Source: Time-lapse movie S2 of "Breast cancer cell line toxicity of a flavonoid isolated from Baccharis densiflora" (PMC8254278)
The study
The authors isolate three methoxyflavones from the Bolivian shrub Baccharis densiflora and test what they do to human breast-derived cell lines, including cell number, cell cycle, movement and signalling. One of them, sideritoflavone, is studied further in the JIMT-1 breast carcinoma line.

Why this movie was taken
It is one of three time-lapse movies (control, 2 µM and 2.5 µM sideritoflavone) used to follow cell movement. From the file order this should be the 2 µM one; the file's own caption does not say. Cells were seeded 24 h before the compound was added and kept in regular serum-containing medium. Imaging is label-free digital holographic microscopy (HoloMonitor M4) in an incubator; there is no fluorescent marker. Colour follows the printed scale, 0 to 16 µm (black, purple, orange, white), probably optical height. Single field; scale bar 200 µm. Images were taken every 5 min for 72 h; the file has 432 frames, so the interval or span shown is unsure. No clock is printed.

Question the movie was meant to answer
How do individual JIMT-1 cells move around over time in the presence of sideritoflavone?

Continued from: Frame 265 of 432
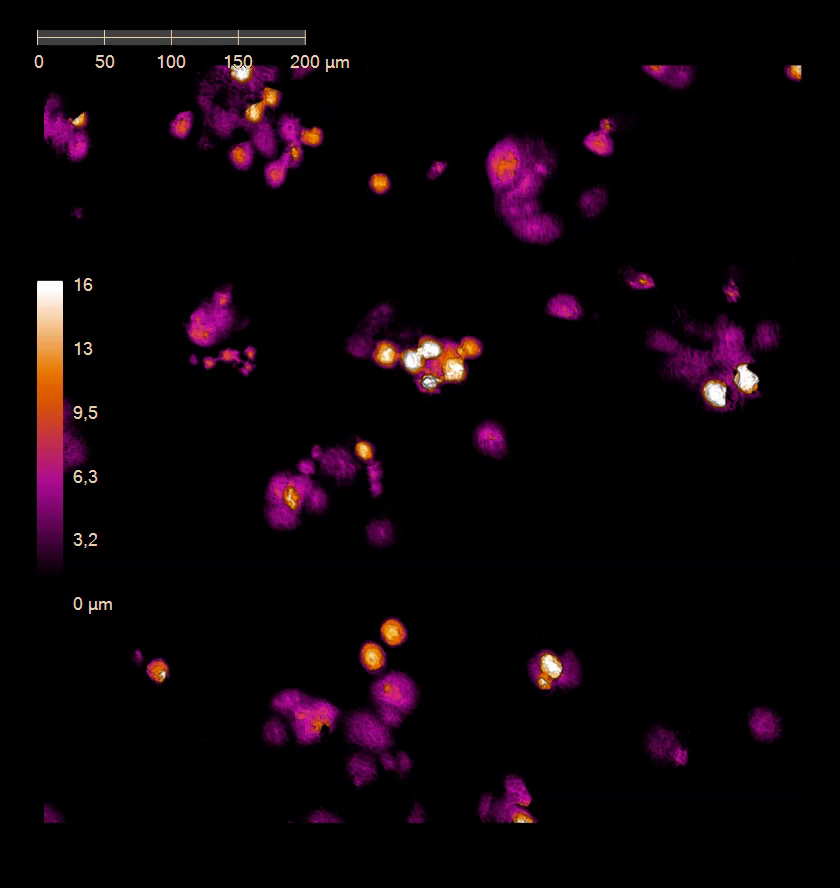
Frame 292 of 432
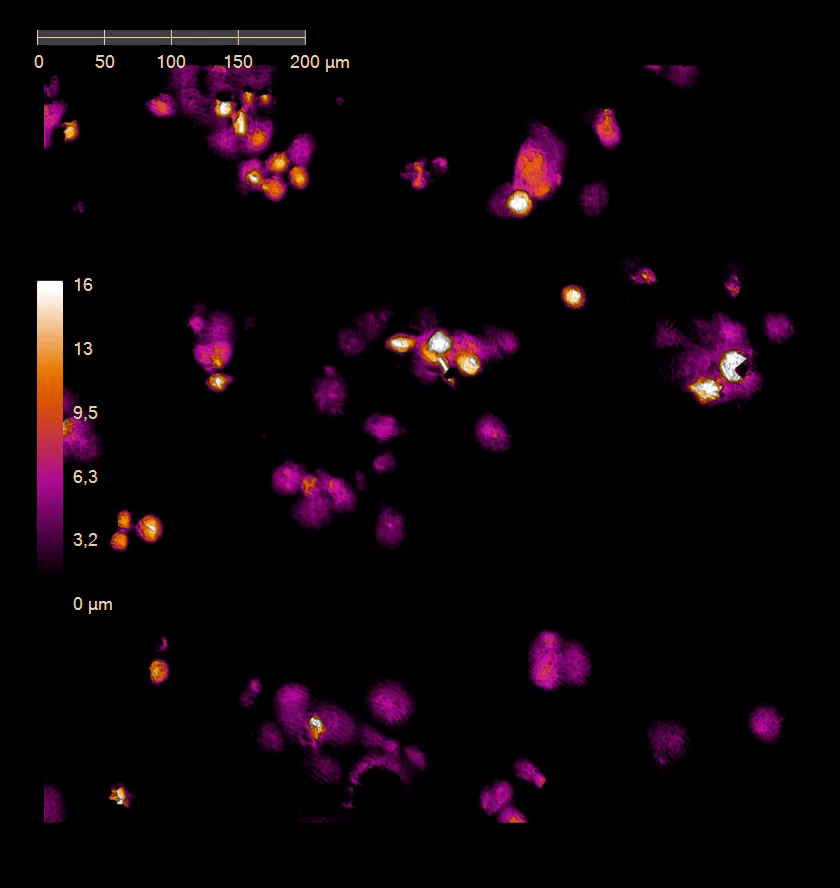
Some rounded JIMT-1 cells now reach an outcome. The top-centre cell, tall since about frame 260, drifts to the side of a small low body that was already there, keeps its compact shape through frame 291 and then breaks into low lobes at 292. At 5–10 min per frame that is about 3–5 h, so a delayed mitosis ending in strongly blebbing cytokinesis is plausible, though blebbing death is possible.

Two tall cells above the lower group travel over 200 µm together, staying close, and one yields two small daughters by 291. Mitotic cells hold on weakly, so this shared path suggests drift and weakens my amoeboid-crawling reading for similar long trips.

Rounding also continues: the lower end of the upper-right arc retracts by 269, and the lone flat cell right of centre by 281; neither divides. Adhesion returns elsewhere. The tall lower-right cell, round since about frame 191, flattens from 279 onto its neighbours with no clear division, after some 85–90 frames (7–15 h); slippage out of mitosis or simple re-adhesion could do this. A right-hand cell leaves the central cluster and spreads, and another central cell draws out a long, stiff-looking process.

The fragments beneath the left lobed group give way to one compact, then spindle-shaped body by 279, so my apoptosis suggestion now looks doubtful.

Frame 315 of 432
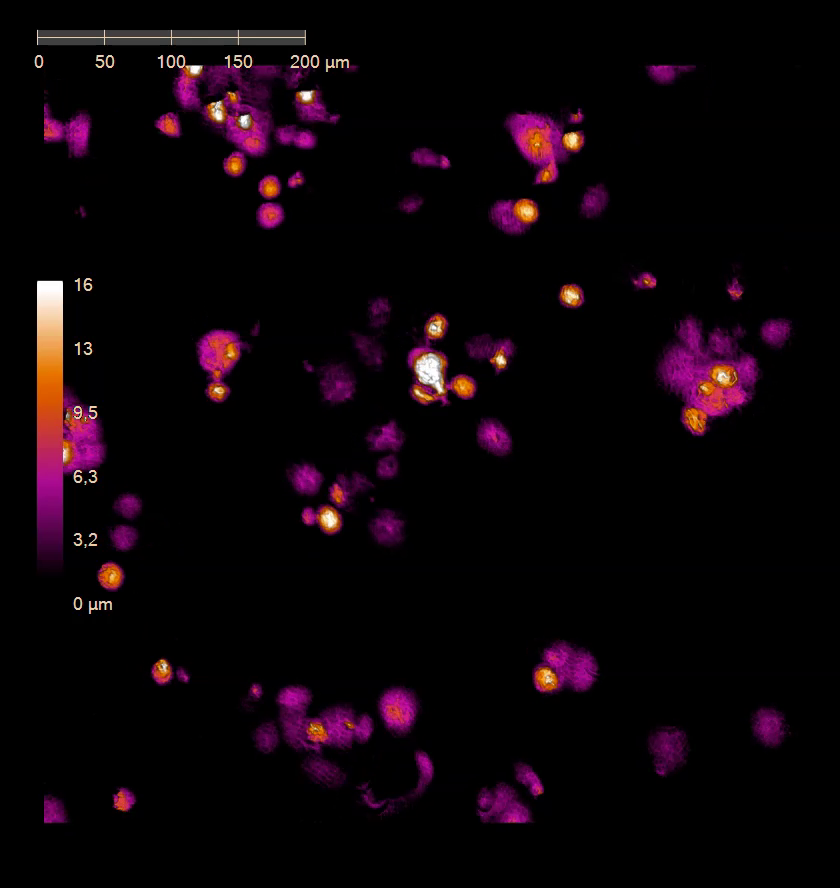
A cell that had stayed rounded for about 3–5 h still manages a two-way division. The lobes at top centre resolve by frame 294 into two compact daughters of similar size. The lower one settles as a separate flat cell by 303, while the upper meets the small low body that had stood beside it before the division, and from 302 those two stretch as one elongated outline. Delayed satisfaction of the spindle checkpoint, then a blebbing but bipolar exit, fits this and makes blebbing death unlikely; the joined shape is contact with a neighbour, not a third daughter. The lower-left pair flattens and stays separate, confirming that division, while their tall companion moves about 45 µm away.

Rounding continues: a lower-group cell becomes tall by frame 307, and one part of the lower doublet by 311; neither clearly divides.

The central cells pack into a very tall aggregate as flat area is lost, suggesting cohesion with weak substrate grip, yet one cell separates at its top. A dense cell likewise leaves the far-right group by 300 and rejoins by 315, while its sheet spreads. The upper-right arc breaks after a thin bridge forms between its parts.

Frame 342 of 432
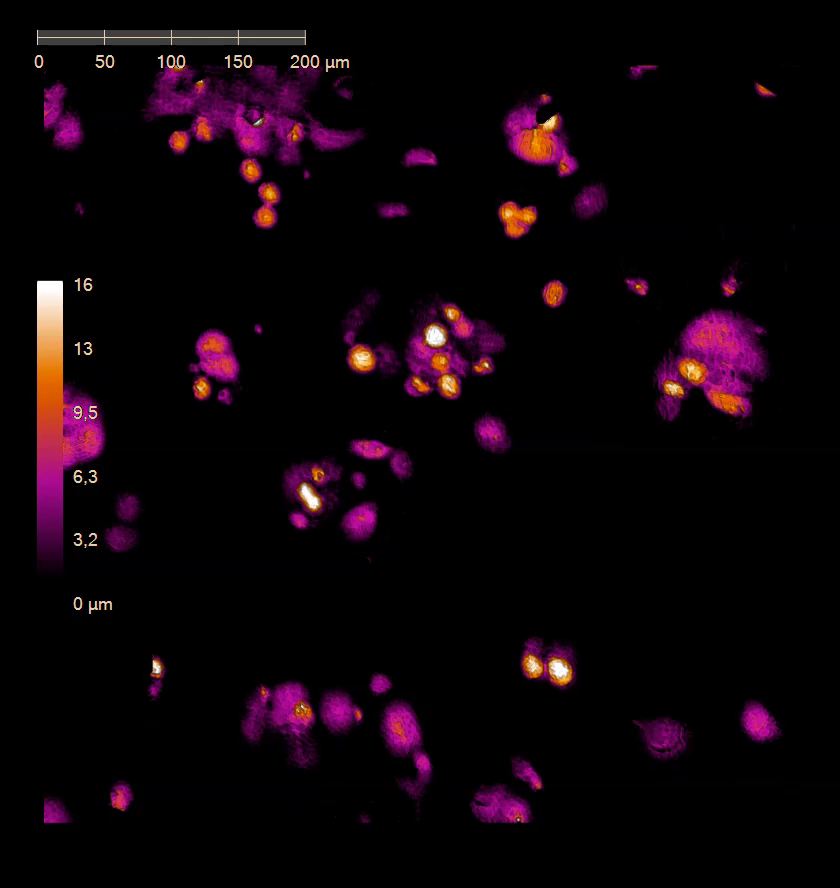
Mitotic exit in these JIMT-1 cells can be late and its products can stay close. The isolated rounded cell right of the central cluster, tall since about frame 281, keeps its shape to 327, elongates at 328 and becomes two small bodies by 329, some 46 frames (4–8 h) after rounding. They draw together and form one compact oval by 342; overlapping daughters or failed cytokinesis would look the same here. Below the upper-right group, a flat cell rounds by frame 319 beside its tall partner; one of the pair is broken or elongated at 337–338, and three similar bodies touch by 342, suggesting division of one next to an undivided cell.

Rounding still recruits flat cells: one left of the central cluster contracts and is very tall by 337–342, and the lower-right group has two tall cells from about frame 322. Neither site shows a clear division. Conversely, the central aggregate opens into separate tall cells with flat area between them, so its cohesion was reversible. The tall cell below the lower-left pair slides sideways out of view between frames 315 and 319, covering about 30 µm in three frames, so it was only loosely held; the spread pair stays in place.

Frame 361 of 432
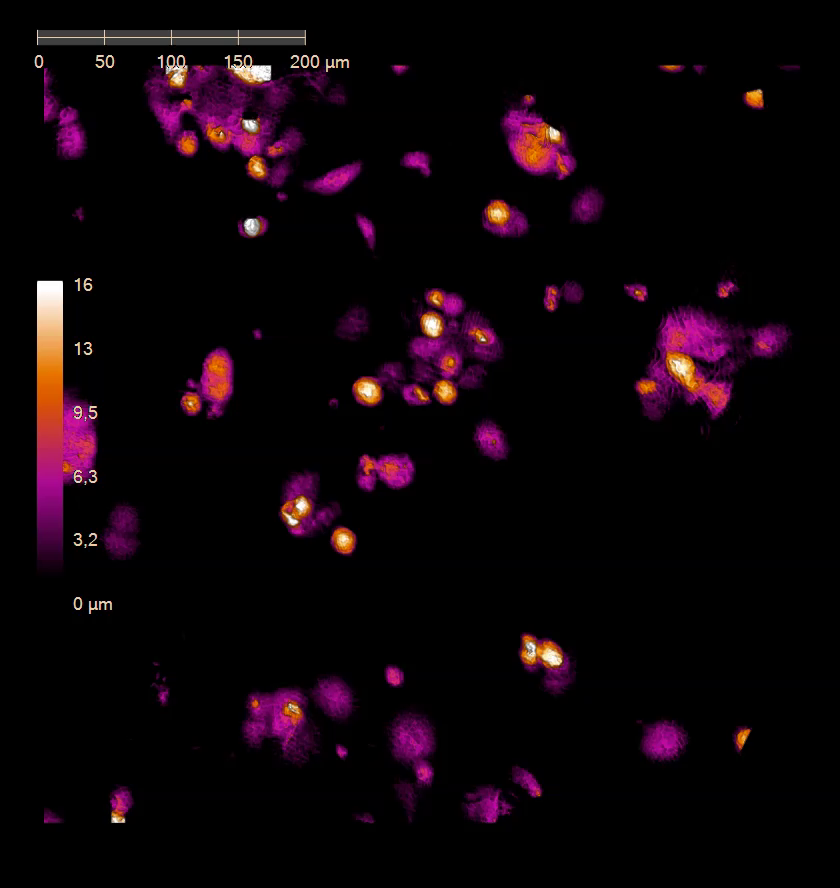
Cell separation in these JIMT-1 cells proves reversible in both directions. Right of the central cluster, the compact oval parts again from about frame 346 into a lobed body and a flatter, rounder neighbour, still apart at 361, so overlapping daughters fit better than failed cytokinesis. Conversely, two of the three touching bodies below the upper-right group become one flat oval under a tall cell by 348; cytokinesis failure or overlap fits better than a completed division.

Two round cells below the upper-left sheet draw together, form a dumbbell by 351 and collapse into one very dense body by 358. One cell climbing over the other is most likely, although fusion cannot be excluded and phase errors may exaggerate the height.

Rounding continues: flat cells in the lower group and at far lower right become tall by 345 and remain undivided. Spread-cell crawling also persists: a spindle-shaped cell turns and moves about 25 µm, and another appears free beside the upper-left sheet, so polarity and adhesion are not lost everywhere.

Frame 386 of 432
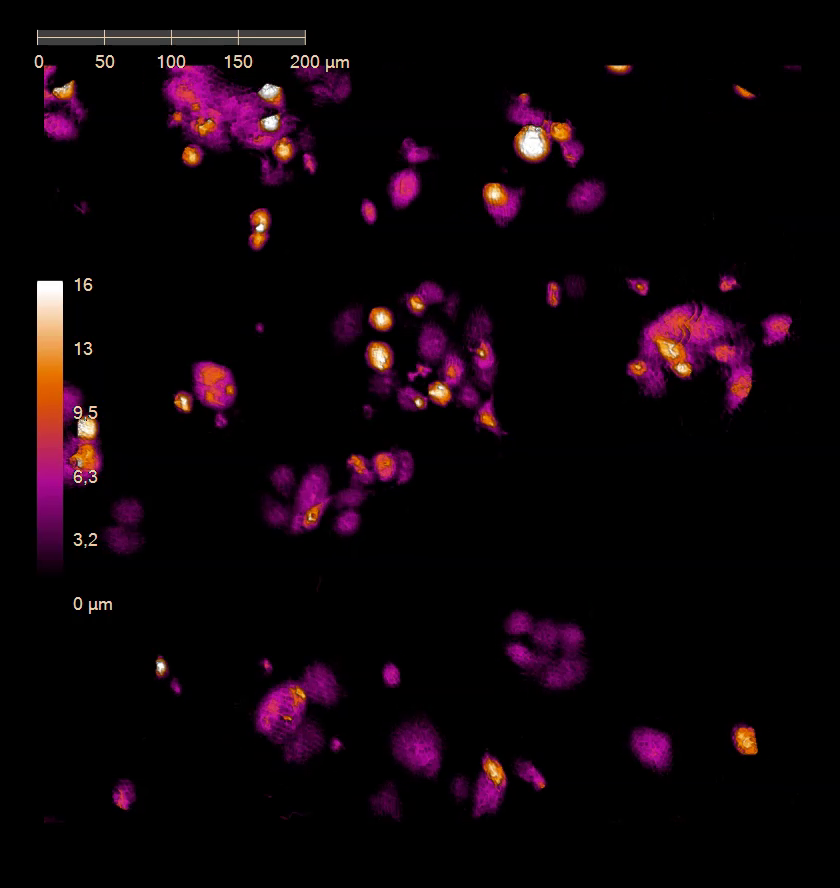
Several JIMT-1 cells that had stayed rounded now regain adhesion, and some probably complete mitosis. In the lower-right group, two cells tall since about frame 324 break up by frame 365 and flatten by 369; five low bodies are distinct by 386. Two bipolar divisions plus their flat neighbour would give that number, so delayed but productive mitosis fits best, though multipolar division is possible. Below the central cluster, the tall cells likewise give way to several flat bodies, consistent with division or respreading.

The dense body under the upper-left sheet reopens by frame 365 into two tall, touching cells. They stay separable, which supports my overlap reading and makes fusion unlikely.

New rounding continues: a large upper-right cell contracts between frames 378 and 382 to a very tall sphere, suggesting mitotic entry, perhaps of a polyploid cell.

Spread cells still crawl. The spindle-shaped cell moves about 50 µm, mostly before frame 373, then nearly stops beside a small neighbour, while another repeatedly changes shape with little net travel.

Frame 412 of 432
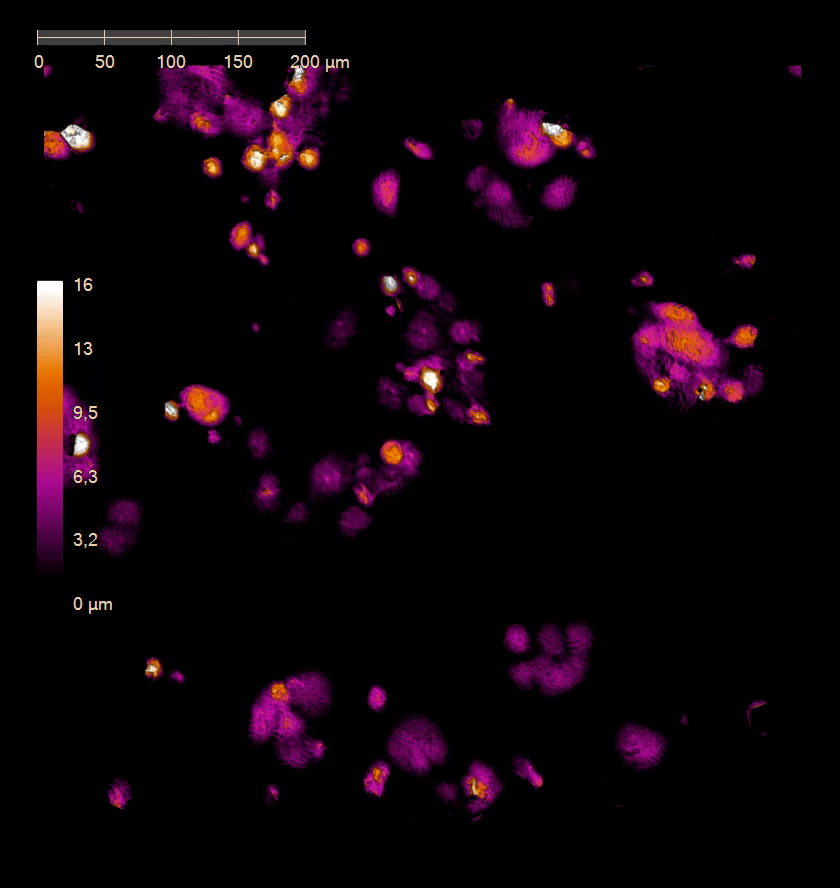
Rounding in these JIMT-1 cells now ends in several ways. The large upper-right cell stays very tall until frame 396, becomes irregular by 398 and by 412 is again one broad, flat cell beside a small dense body. After about 1–3 h round with no clear daughters, mitotic slippage or failed cytokinesis could explain this, as could reversible detachment.

One outcome looks more damaging. The lower cell of the touching pair under the upper-left sheet turns ragged at 398–400, is in about three pieces at 401 and leaves unequal small bodies beside its partner, which fits apoptotic blebbing or multipolar division. The tall cells at the central cluster's edge give no such evidence. From frame 403 the lower one loses part of its outline and then looks cut straight across; by 411–412 only a thin rim and fragments show, as expected when the height reconstruction fails on a tall cell. The tall cell at far lower right likewise drops to a bare rim in single frames and comes back in the next, without leaving its place.

Spread cells keep their motility: the lower group's elongated cell stretches at 390, and low bodies then scatter leftward. The five lower-right bodies stay flat, supporting stable re-adhesion after their probable divisions.

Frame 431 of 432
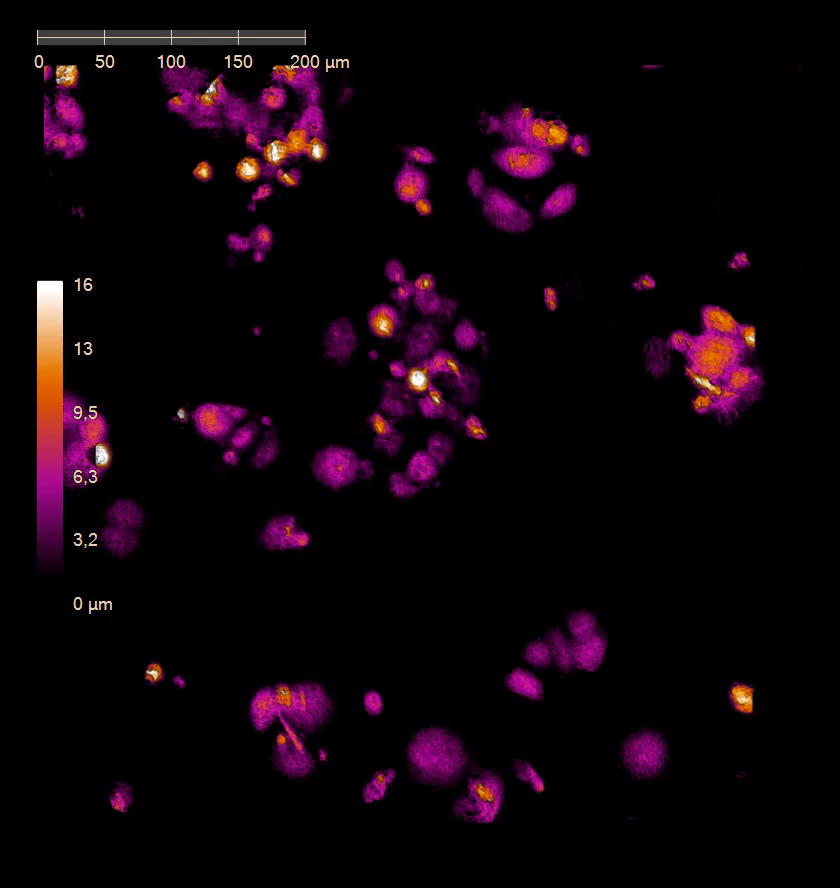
Several JIMT-1 cells that seemed to have failed mitosis now prove recoverable. The large upper-right cell parts by frame 428 into an upper body and a separate oval one, so delayed daughter separation, or overlap with a neighbour, now fits better than slippage. At the central cluster's upper left, both tall cells show again from frame 414 where they had been, so neither had died or detached. The upper one reshapes between 421 and 428 into smaller, lower bodies, suggesting division or blebbing; the other stays tall to 427 and then lowers somewhat. The far lower-right cell again alternates between a full body and a bare rim at one place, so it too persists, tall and undivided.

Adhesion also returns: the tall cell below the cluster flattens by 425, and tall cells below the upper-left sheet give way to flat bodies.

Movement persists in spread cells. The oval cell near top centre repeatedly changes shape and contacts a spindle-shaped neighbour by 425, while the far-right group shifts about 25 µm together, leaving a thin cell behind.

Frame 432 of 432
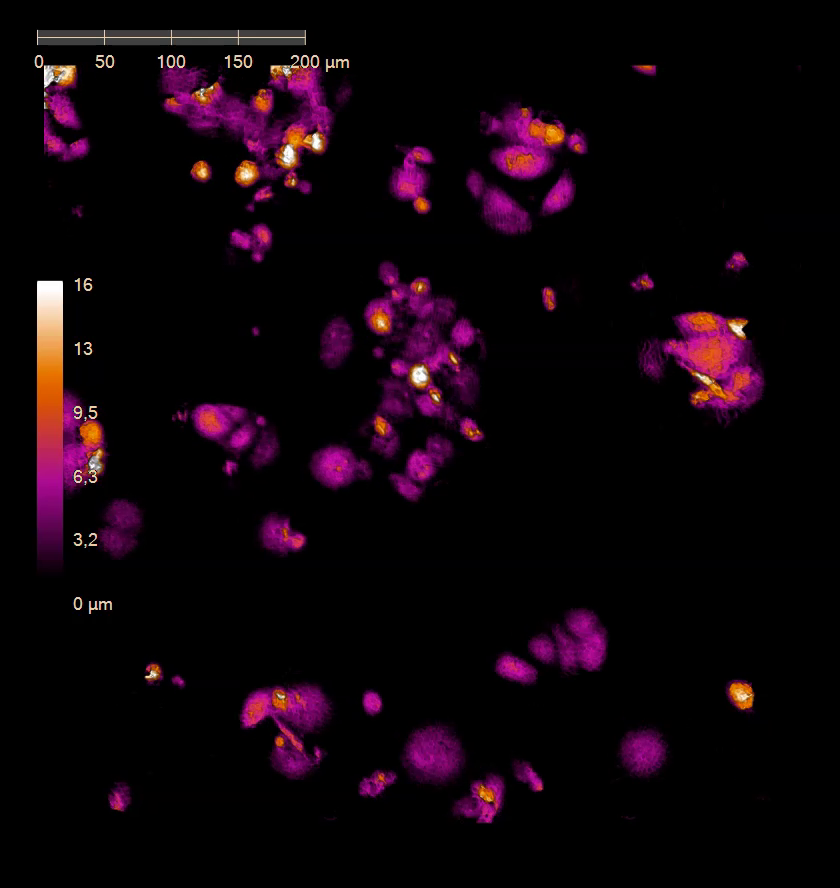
The JIMT-1 cells make only small adjustments in this last step, so no new division, rounding or death can be called. In the far-right group the upper cell lengthens over its broad neighbour, and a dense, narrow cell stretches along the lower edge. The group stays together, which suggests contacts that hold while individual cells reshape. The oval cell beside the lower-right sheet moves roughly 10 µm while its neighbours hardly shift, so it still crawls. A tall upper-left cell moves a similar distance to meet another.

The very tall central cell remains rounded without dividing; mitotic delay and weak adhesion are still both possible. Flat, motile cells therefore coexist with rounded ones to the end. Prolonged rounding and irregular division would fit disturbed spindle function, but this movie alone cannot assign them, or any change in motility, to sideritoflavone.

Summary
Each JIMT-1 cell alternates between a spread state, gripping the substrate and crawling, and a rounded state used for mitosis or adopted when adhesion weakens. Times are uncertain: frame 432 would be 36 h at 5 min per frame or 72 h at 10 min.

Early on, cells crawl and some divide, with daughters flattening again (frames 1–103); one splits three ways at frame 25 and rejoins. Tall, round cells rise from about 9 to 32 by frames 109–121 (9–20 h), from a fifth to three-fifths of the cells, then stay near two-fifths. Mean height rises from 4.0 to 5.1 µm and returns to about 3.8. The central sheet retracts (175–237), packs into a tall aggregate by 315 and reopens by 342. Some rounded cells divide late but in two (294, 329); others respread with no clear division. Several apparent deaths or losses were reconstruction failures or cells leaving view. Cell bodies increase only about 1.4–1.7-fold although total optical volume doubles. In the film taken to be the control, bodies increase at least 2.5-fold and tall cells fall from nearly half to under a tenth by frames 200–260. Slowed or failed division and prolonged rounding under sideritoflavone would fit, but these are single fields with different starting states.

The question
The movie answers partly. Cells keep moving throughout, but unequally. In approximate automatic tracking over 12 frames (1–2 h), spread cells move a median of 4–6 µm here and 7–9 µm in the control film, so crawling looks slower; the other treated film gives 6–7 µm, so there is no clear dose order. Rounded cells move 8–10 µm here. The longest trips are theirs: about 100 µm by 175, 195 µm by 213 and over 200 µm between 265 and 292. Two of them followed one arc and two moved side by side, so drift contributes. The oval cell right of the central cluster stays within about 20 µm to frame 361, tall for over 100 frames and then flat again undivided. Crowding, division and overlaps break many tracks.

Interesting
First, rounding lasts long. Tall spells have a median of 12–20 frames here against 5–8 in the control film. The top-centre cell stays round about 33 frames before giving two daughters; the lower-left pair stays round about 95 and ends as one lobed sheet. A disturbed spindle holding the checkpoint, or weak adhesion, could cause this; I am moderately sure rounding is prolonged, unsure why. Tubulin and histone reporters would test it.

Second, rounded cells travel farther than spread neighbours. Amoeboid crawling, poor attachment with drift, or both could cause this; my confidence is low. Cortical actin imaging, bead tracking for flow, and ROCK inhibition could separate them.

Third, cells keep growing while dividing less. Optical volume per body rises by roughly 10–40% here and falls in the control film; the largest isolated cells (top 5%) go from about 24 to 32 µm across, against 23 to 26 µm, and one flat cell near the bottom reaches about 41 µm. Polyploidy after failed division, as at frame 25, could explain it, as could overlap or extra spreading. I am fairly sure of the sizes, unsure of the cause. DNA staining after imaging, dry-mass measurement and lineage tracing would help.

